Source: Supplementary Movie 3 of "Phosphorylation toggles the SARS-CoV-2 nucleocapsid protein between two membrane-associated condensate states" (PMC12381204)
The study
The authors work in a cell-free system. They mix purified nucleocapsid protein (N), unmodified or phosphorylated in vitro, with viral RNA so that it forms droplets (condensates), and test how these behave with artificial membranes, giant unilamellar vesicles (GUVs), that carry a viral membrane protein fragment or none.

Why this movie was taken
It is one of six conditions (unmodified or phosphorylated N; GUV with no fragment, Nsp3 fragment or M fragment). Here condensates of unmodified N and RNA (first 1000 bases of the viral genome) are held with optical tweezers and brought to a GUV coated with the GFP-tagged Nsp3 fragment (residues 1-111). The GUV is at the centre of the field. The supplement speaks of two manipulated condensates; it does not identify the other objects in view. Single-panel greyscale widefield view; no fluorescence colour is visible in the frames supplied. 2 frames per second; printed clock 00:00 to 00:38 (min:s). Scale bar 10 µm.

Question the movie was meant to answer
What happens, if anything, to the condensates and the vesicle membrane when they are brought into contact?

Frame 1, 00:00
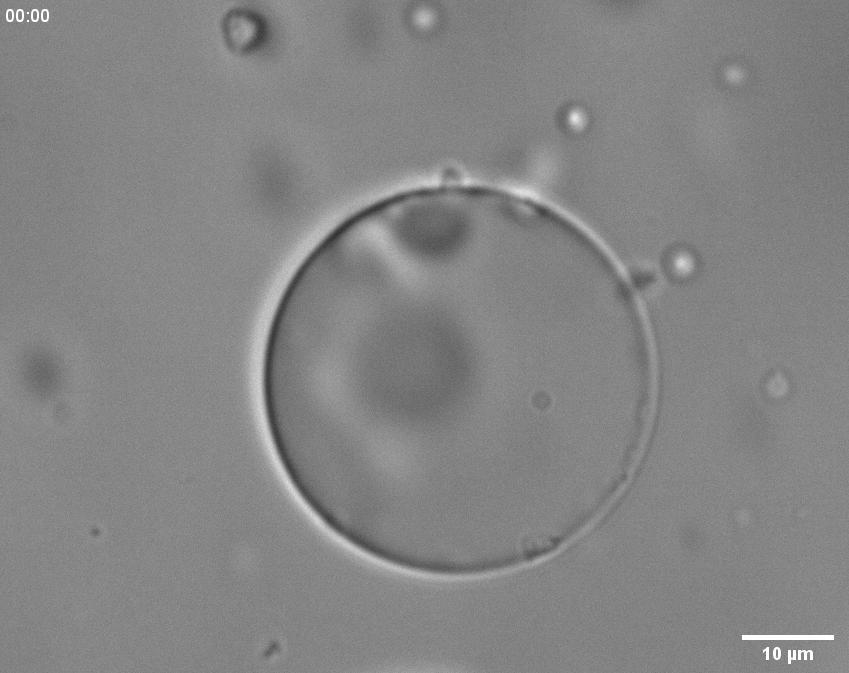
This reconstituted system isolates one encounter from coronavirus infection: nucleocapsid protein (N) meeting a membrane that displays Nsp3. N binds RNA through folded domains and flexible, positively charged regions, and many weak, multivalent contacts gather both into condensates. In infected cells, Nsp3 is part of the pore in double-membrane replication vesicles; its N-terminal region, represented here by residues 1-111, faces the cytosol and is known from other work to bind N. That contact is thought to keep N and viral RNA near sites of RNA synthesis. Phosphorylation generally makes N-RNA condensates more fluid and is linked to this role, so unmodified N tests whether binding occurs without it. A condensate could ignore the membrane, stick as a bead, or spread and wet it, depending on adhesion relative to its surface tension and viscosity.

At the start, the GUV, about 43 µm across, is intact, with a smooth, nearly circular outline suggesting a membrane tense enough to suppress visible undulations. Rounded bodies 2-4 µm wide outside it, including one close to its upper right flank, are probably condensates, though which are trapped is unclear. Small unidentified particles already sit on the membrane, so they cannot count as binding events. Contrast is refractive, so the GFP-Nsp3 coat itself is not visible.

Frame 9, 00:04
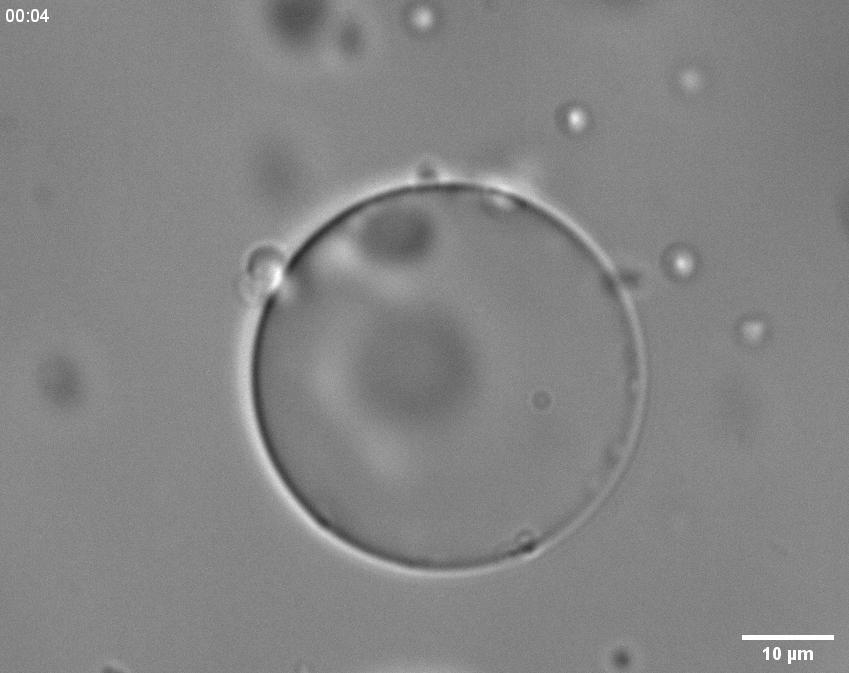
The trap has now delivered a first body, probably of condensate, so the encounter begins. While it was held above the vesicle, a second rounded body moved in beside it between 00:01 and 00:02, as a droplet drawn into the same trap would, and the two then travelled as adjoining lobes. They covered about 25 µm in some 1.5 s, far faster than a micrometre-sized droplet could diffuse, and reached the GUV's upper left flank by 00:03. Both lobes moved together, so they are probably a single delivery rather than two separately manipulated condensates. The stationary body near the upper right flank, highlighted earlier, is not the one delivered.

By 00:04 the lobes abut the membrane and the outline is disturbed where they meet, but they stay rounded and the GUV stays intact. N could be beginning to bind Nsp3 there, yet neither spreading nor adhesion is established: the trap itself may be pressing them together. The GUV, almost still until then, shifted about 1.2 µm toward their side as they arrived, so they have not simply pushed it away. Adhesion could pull it that way, but trap force on the vesicle wall or flow from the fast transport could too; release or retraction would distinguish them.

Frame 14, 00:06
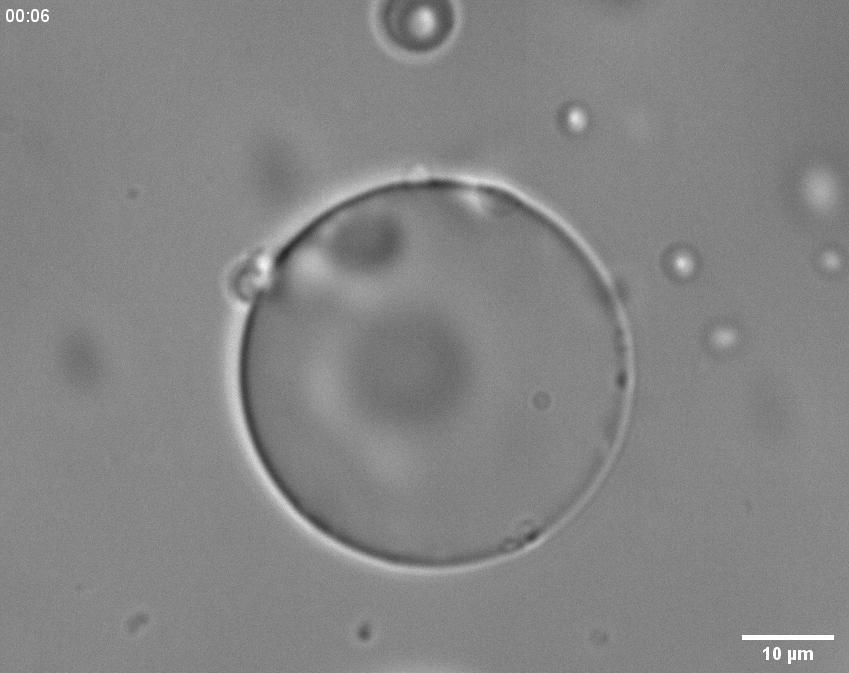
The condensate pair and the vesicle now behave as a mechanically coupled unit, but wetting still is not visible. The GUV moves back and forth by about 1 µm before ending about 1.3 µm farther toward the contact side, and the pair largely follows without a gap opening. That favours adhesion, as multivalent N-Nsp3 binding could provide, although shared flow or a trap holding the pair there could do the same. The contact is not rigid: around 00:05 the pair swings along the membrane so one lobe points outward and down, then partly returns. The lobes remain distinguishable, with no visible film spreading from them, and the GUV is neither breached nor visibly wrapping them.

Above the vesicle, a trap picks up a larger body at about 00:05. It comes into focus while jumping some 6 µm in 0.5 s onto the place where a small bead had been sitting, and then stays there. It is about 8 µm across, with a dark rim and bright centre, as a refractive droplet would look, so it may be the second manipulated condensate. Two beads beyond the upper right flank also keep their positions to within about 0.2 µm while neighbours drift. They share focus with the vesicle's equator, probably well above the chamber floor, so they are more likely trapped than stuck to a surface.

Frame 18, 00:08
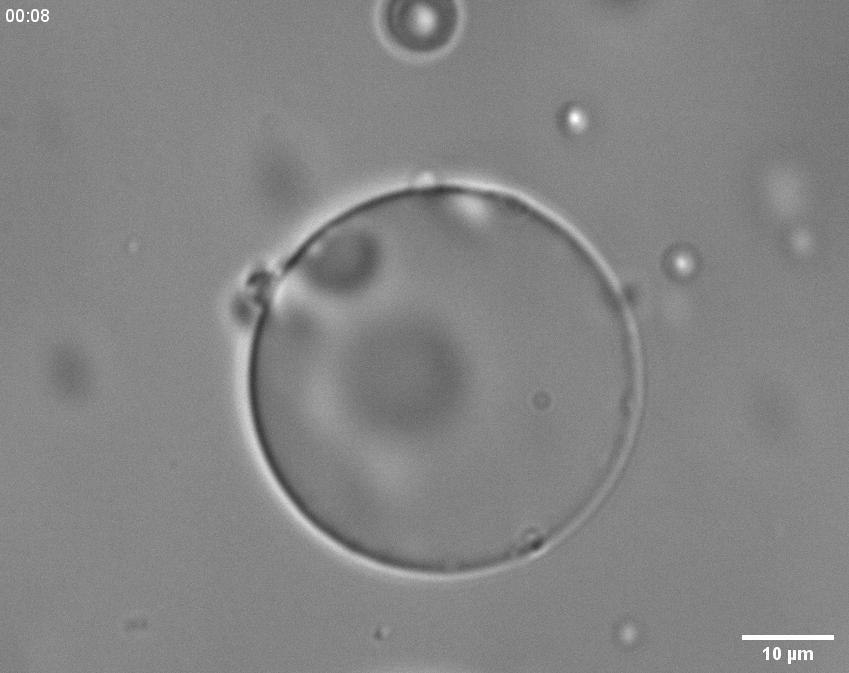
The condensate pair now looks attached to the GUV rather than merely carried beside it. Over 2 s the vesicle moves about 1.6 µm away from the pair's side, more than 2 µm back toward it, then nearly 2 µm away again, all along a line that runs close to the pair, which follows each reversal without a gap opening. Free particles share the moves toward the pair but not the last recoil, so the shared flow I considered earlier explains the rhythm less well than force applied at the contact. Many weak N-Nsp3 contacts could supply such grip, although nonspecific adhesion or a trap acting on the pair or on the vesicle wall is not excluded.

The attachment still seems able to shift: the pair ends roughly 1 µm farther down the flank, by sliding, pivoting or slight vesicle rotation. Its lobes gradually turn from bright to dark while the stationary bodies at the upper right keep their contrast, so the pair probably moved in depth rather than changing composition.

Two lobes persist as a compact bead, and the GUV keeps its diameter and closed outline. Adhesion gains support, while spreading, engulfment and rupture remain unseen.

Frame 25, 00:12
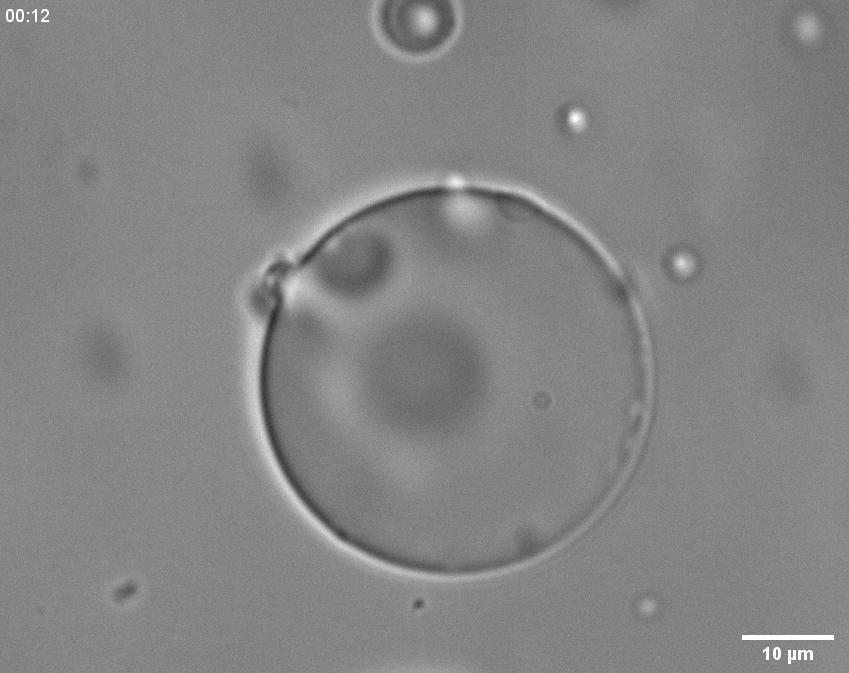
The condensate pair stays on the vesicle after the tugging stops, so it now behaves as an attached passenger. The GUV moves about 1 µm toward the pair's side by 00:09 and recoils about 1.6 µm in the next 0.5 s, a recoil that most free particles do not share. From about 00:10 it hardly moves, at most about 0.3 µm in each half second, with the pair still in contact and no gap open. Release of the pair from the trap would end the motion in this way, although release itself is not visible. Contact that outlasts the pulling favours adhesion.

The vesicle also seems to turn by roughly 5°. A particle on its top shifts clockwise along the membrane, a fainter mark near the bottom seems to do the same, and the pair climbs the flank by about 1 µm in that same sense. Rotation therefore explains this shift better than sliding does, although tilt could contribute.

Multivalent N-Nsp3 binding is a plausible anchor, but the movie cannot exclude nonspecific sticking. The lobes remain distinct and compact, without visible spreading or merging, and the vesicle stays closed at the same diameter.

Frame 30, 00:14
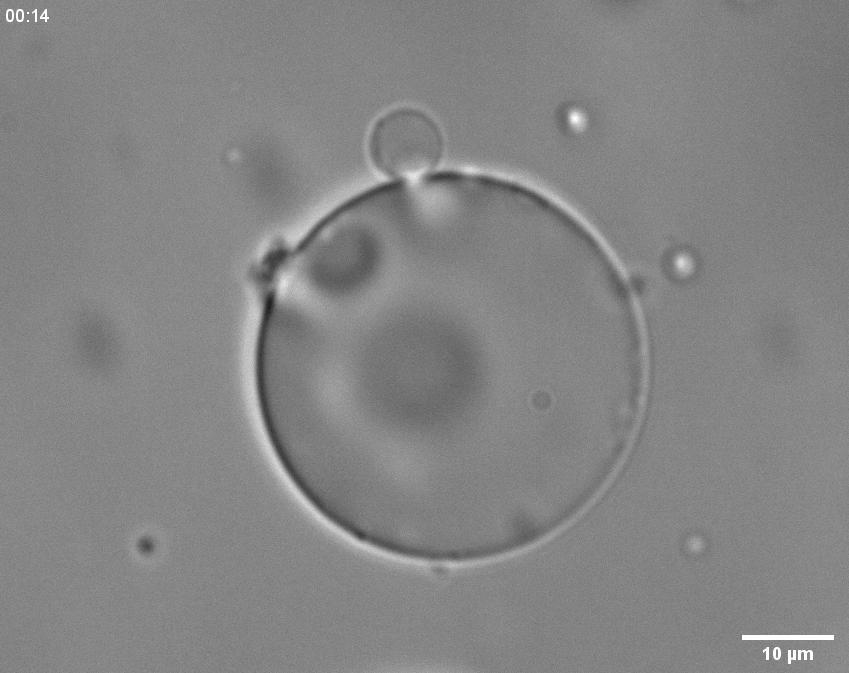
The larger trapped body is now delivered to the GUV, giving the membrane another contact to test. It is about 8 µm across, leaves the place above the vesicle where it had been held, covers roughly 10 µm in 0.5 s and meets the vesicle's top by 00:14, too fast for diffusion and similar to the first delivery. It is probably the second manipulated condensate. Once in focus it shows a thin rim and pale interior, as trapped condensates of this size also do in the fragment-free condition, so that look does not make it a vesicle. The bright spot at the contact could be the smaller bead that had occupied the same trap, or light focused by the droplet.

The GUV, almost still until the body arrived, then shifts about 1.3 µm toward it rather than recoiling. Adhesion through N-Nsp3 binding could pull it, but nearby particles also drift that way and the trap may still act on the body or the membrane. The body stays round, with no visible spreading or fusion.

The first pair remains attached and climbs another 1-2 µm along the flank, while marks at the top and opposite flank shift clockwise too, supporting continued vesicle rotation.

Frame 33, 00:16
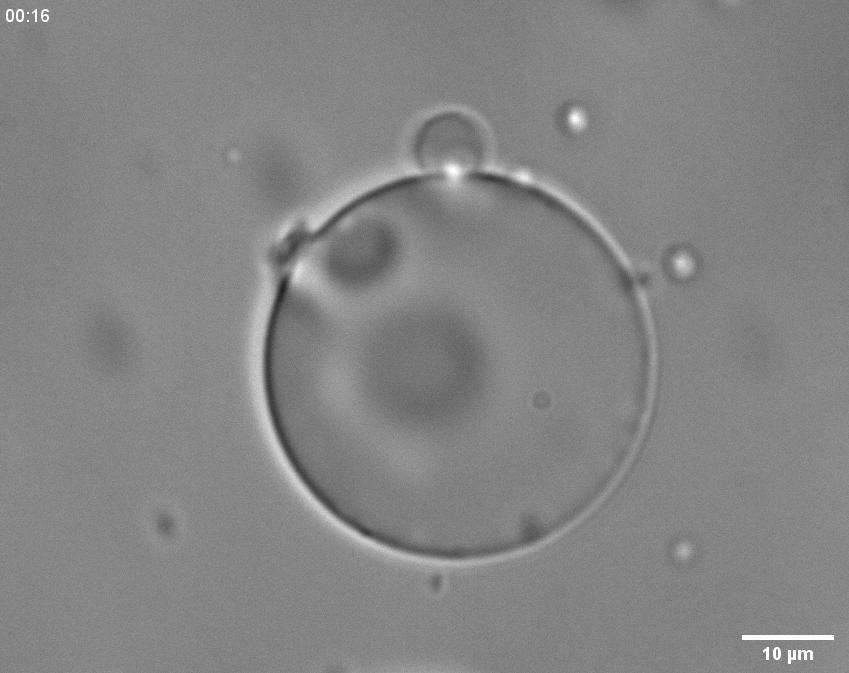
The larger condensate candidate now seems coupled to the GUV, yet mobile along its surface. The vesicle sinks by about 1.2 µm until 00:15, then rises again toward the body, and the body follows both ways without separating. The motion runs almost along the line to the contact, so force applied there, by the trap or through adhesion, is a likelier driver than general flow. In the final 0.5 s the contact and its bright spot jump about 4 µm along the membrane, perhaps dragged by the trap. A bright mark farther along the top also advances, but the first pair climbs less, and marks at the opposite flank and bottom show little net shift. Whole-vesicle rotation, which I favoured earlier, therefore does not explain this motion well. Sliding over a fluid membrane fits better: lipid-anchored Nsp3 is probably laterally mobile, so a contact could hold while it moves.

The body stays round at about 8 µm but protrudes roughly 1 µm less than at 00:14, with its rim darkening. Overlap with the GUV in depth would do this; flattening is unproven. The first pair stays compact, and neither rupture nor fusion is visible.

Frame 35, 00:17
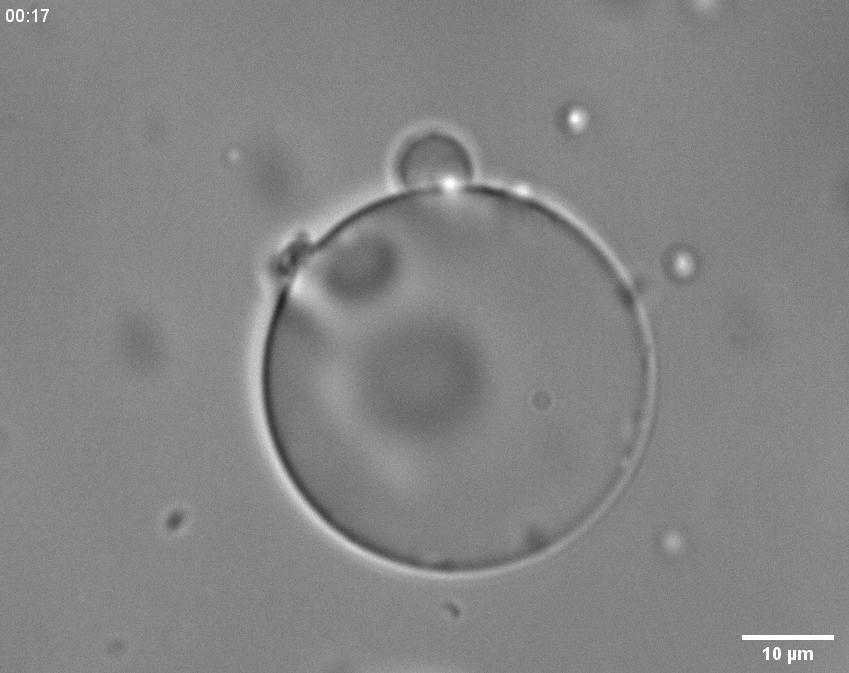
The larger condensate now begins to drop out of the focal plane while it stays against the vesicle, as a dense droplet loosened from its trap would under gravity. Its outline remains nearly round at about 8 µm, but its centre falls from some 2.7 to 1.5 µm beyond the GUV outline in 1 s, and the membrane line cuts more clearly across its base. A sphere slipping below the vesicle's equator would overlap it in this way without flattening. The movie's legend reports this fall for the larger of the two condensates after the tweezer releases it; that this body is the larger one is my reading, and the moment of release is not visible.

The body swings about 1.5 µm sideways relative to the bright spot at its base, which keeps its distance from the neighbouring bright mark as the vesicle sinks about 1.4 µm. The spot therefore looks anchored to the GUV, and N-Nsp3 contacts could hold it there while the droplet turns about it. The spot stays compact, so condensate wetting is not shown. The first pair follows the GUV, and I see no sign of fusion or rupture.

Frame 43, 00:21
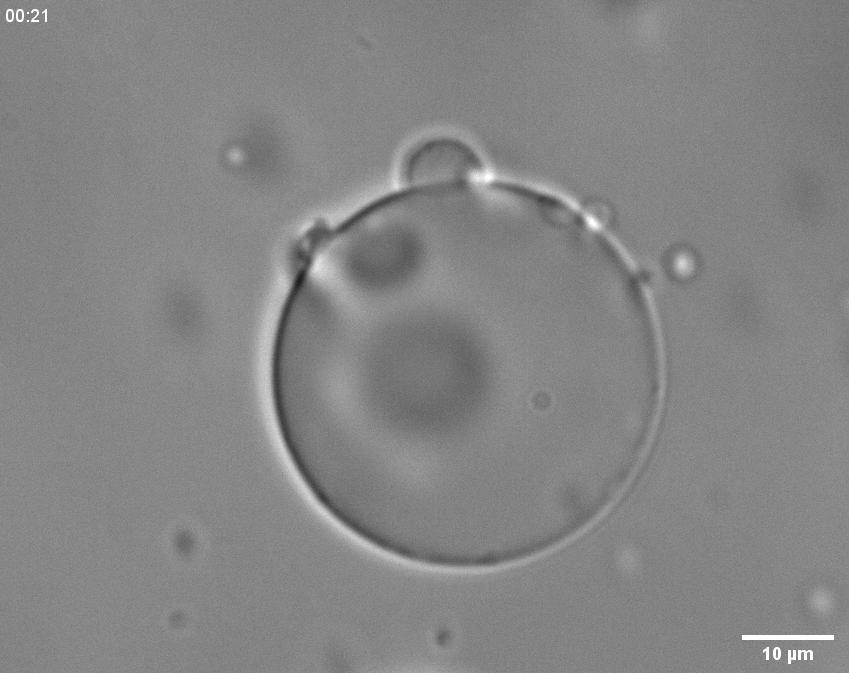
A third delivery now brings a small trapped bead to the GUV. The farther of the two stationary bodies beyond the upper right flank holds its position until about 00:20, moves roughly 11 µm toward the vesicle within 1 s, and meets the membrane by 00:21. It remains a compact bead, with a bright spot at the contact. Its partner stays in place. With the first pair and the larger body, at least three trapped bodies have now been brought to this membrane, one more than the legend counts.

Only as the bead arrives does the quiet GUV shift, about 1 µm toward it, while nearby particles do not follow. Trap force or early N-Nsp3 adhesion could pull it; contact alone does not establish binding.

The larger condensate keeps sinking out of focus, losing about 1.3 µm more of its protrusion while its rounded edge persists and the membrane line crosses it. If it remains against the vesicle, it now lies roughly 12 µm below the equator, some 2 µm/s of descent since contact, a plausible fall for a droplet this large. Its bright spot slides about 2 µm to the edge of the contact, weakening my fixed-hinge idea. The GUV stays closed.

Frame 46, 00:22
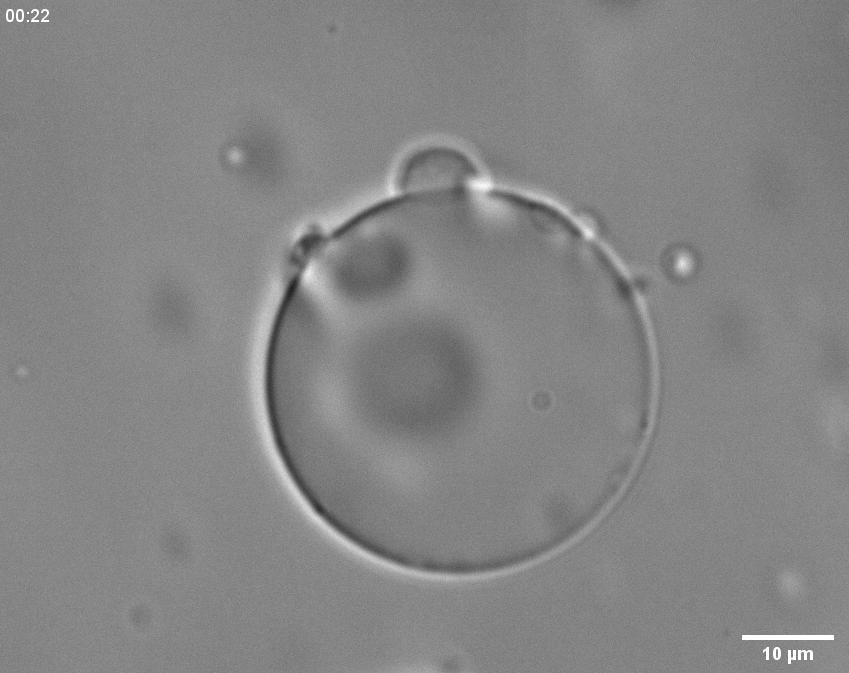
The bead that reached the GUV at 00:21 now moves with the membrane instead of staying where it was brought in, so its contact behaves like an attachment. The vesicle first moves about 1 µm toward the bead's side, then reverses and ends about 1 µm away and lower. The bead follows both phases without a gap opening, while its partner beyond the flank stays in place. The motion runs along the line to the bead, so force applied at that contact explains it better than general flow does. N-Nsp3 binding is a plausible anchor; a trap still steering the bead or tugging the membrane is not excluded. The bead's outline comes and goes with focus, so its fainter look is not evidence of wetting.

The larger condensate has nearly stopped sinking: about 4.4 µm of it still shows beyond the outline, with its bright spot at the contact edge. Adhesion that balances its weight could hold it there, as could support from the chamber floor, and 1.5 s is too short to tell. The first pair stays attached and compact, and the GUV stays closed.

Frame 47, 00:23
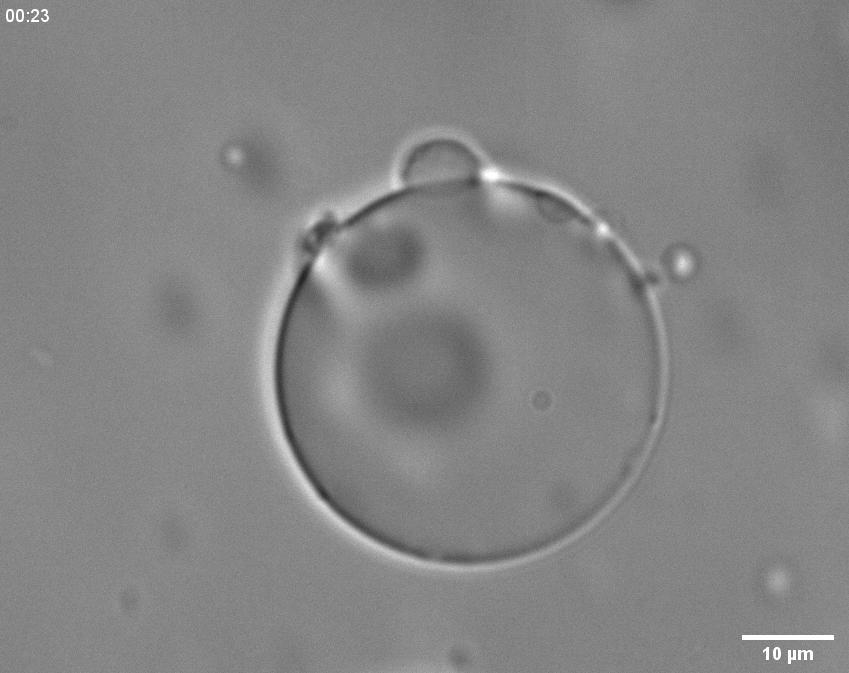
The GUV is now pulled once more toward the attached bead, carrying its other bodies with it. It travels about 1.6 µm in 0.5 s along the line to the bead's contact, which also narrows the gap to the stationary partner, which stays put. Most free particles do not share the sideways part of this motion, so common flow explains it poorly; a trap acting on the attached bead or on the membrane beside it fits the direction better.

The bead's contact spot and the first pair both keep to the membrane, each slipping less than 1 µm clockwise, while the top body lags by a similar amount in the opposite sense. Different contacts therefore shift differently, as sliding over a fluid membrane would allow, although slight tilt could contribute. N-Nsp3 binding would fit contacts that hold while they move.

The bead's outline is hard to see beyond its bright spot. A shallow rounded profile inside the nearby membrane sharpens, but it was faintly present before, so focus is likelier than wetting or engulfment. The top body keeps its height, and the GUV stays closed.

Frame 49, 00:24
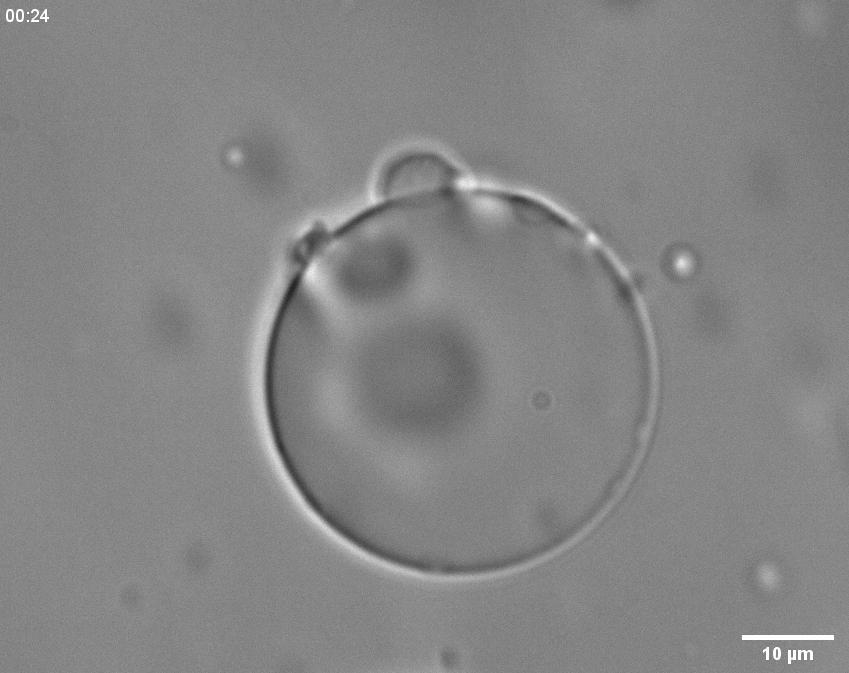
The GUV now reverses along the same line, sinking about 1.1 µm and backing about 1.2 µm away from the stationary partner over 1 s, as it would when the pull toward the attached bead relaxes. Several free particles drift sideways with it, so flow may contribute to the retreat, though it explains the sinking less well. The partner stays put as the gap reopens, behaving as a held body not bonded to the vesicle.

The attached bodies travel with the GUV but not as one rigid shell. The bead's contact spot barely shifts relative to the membrane and the first pair slips by about 0.5 µm, while the top body and its bright spot glide together roughly 1.5 µm toward the pair. This strengthens the case for adhesion that can slide, as laterally mobile Nsp3 would allow if N bridges the contacts, although tilt or a trap could contribute.

The part of the top body still visible keeps its height, arguing against further sinking. The shallow profile inside the membrane blurs again, supporting a focus effect. No fusion or rupture is visible.

